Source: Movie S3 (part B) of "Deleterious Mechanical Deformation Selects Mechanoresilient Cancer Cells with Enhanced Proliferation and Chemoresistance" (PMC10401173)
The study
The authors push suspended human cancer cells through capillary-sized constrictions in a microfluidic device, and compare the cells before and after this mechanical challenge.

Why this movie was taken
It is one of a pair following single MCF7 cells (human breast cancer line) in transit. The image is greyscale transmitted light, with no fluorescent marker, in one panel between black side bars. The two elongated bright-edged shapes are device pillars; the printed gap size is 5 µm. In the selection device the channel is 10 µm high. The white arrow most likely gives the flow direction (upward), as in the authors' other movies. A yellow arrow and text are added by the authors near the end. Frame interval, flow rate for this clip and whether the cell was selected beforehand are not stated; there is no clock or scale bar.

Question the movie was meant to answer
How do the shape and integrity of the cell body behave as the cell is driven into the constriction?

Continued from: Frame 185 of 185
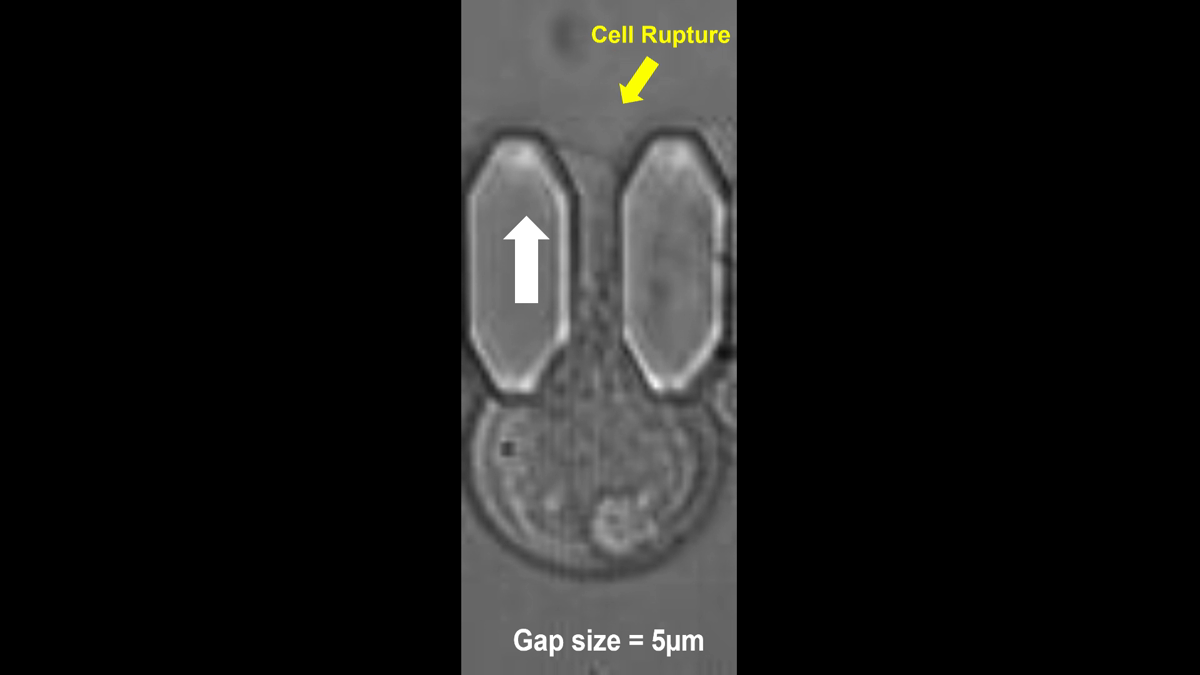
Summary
An MCF7 cell driven into a 5 µm gap behaves as two mechanical parts: a bulky, organelle-rich body held at the entrance, and a clear, compliant tip beyond it. Cortex, membrane, crowded interior and wall friction probably share the resistance to the driving pressure. No clock is shown, so times are frame numbers; sizes are scaled from the printed gap and are approximate.

The cell is already wedged at frame 1, with granules ending midway along the gap and a smooth bulb at the exit. The body never visibly advances, but measured against the pillars its granules creep about 0.3 µm toward the exit over the clip and its rear edge about half as much. The bulb leans away from the arrow-marked pillar (frames 16–19), then tips toward it in two quick steps (frames 90–94 and 121–122), and widens slightly from about frame 121. The authors' rupture label appears at frame 141, before visible failure. From about frame 149 the dome collapses; clear material streams sideways over the arrow-marked pillar at nearly 2 µm per frame, leaves the view by frame 155, and thins by frame 163. A low, faint boundary remains through frame 185, while traces downstream fade slowly. The cell never passes through.

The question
The movie answers this partly. The cell body keeps its shape while held (frames 1–149), then integrity appears to fail locally at the organelle-poor tip (frames 149–163), leaving the granular body in place (frames 163–185). The collapsing dome, the thinning sideways stream and the slow clearing downstream favour rupture with loss of cytosol, in agreement with the authors' label. However, no tear is resolved, and without a membrane or leakage marker a displaced, retracting bleb is not fully excluded. In the authors' companion clip of an intact MCF7 cell in a gap of the same size, granules reach close to the leading tip and the cell moves steadily through, so a clear, granule-free bulb is not a necessary part of transit. This clip does not show entry, passage, nuclear integrity, resealing or survival, and one cell cannot show how often rupture occurs.

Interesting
First, organelles stay out of the tip throughout, unlike in the intact companion cell. This could mean a bleb filled by cytosol filtered through a jammed or mesh-bound interior. I am confident of the separation, but not of its cause, nor that it predisposes to rupture. Membrane, actin and organelle labels, with and without actin depolymerisation, would test it.

Second, the body neither deflates nor lurches forward after the tip fails; its slow creep simply continues, which suggests the driving pressure is still on. The tear may have resealed or plugged, or the interior may drain too slowly to see: in other cells, local pressure release leaves the rest of the cell pressurised for minutes [PMC13008352]. The stability is clear; the explanation is a guess. An impermeant dye added before or after rupture, calcium removal and recorded pressure would separate these.

Third, the tip fails after two quick tilts toward the side where it later spills and a slight swelling. The second tilt coincides with a change in a profile, probably a neighbouring cell, at the adjacent gap, while the first does not. This could reflect changing local flow or progressive membrane–cortex detachment. I have low confidence that these are precursors. Membrane tension probes, tracer beads and many cells held at constant pressure would test it.

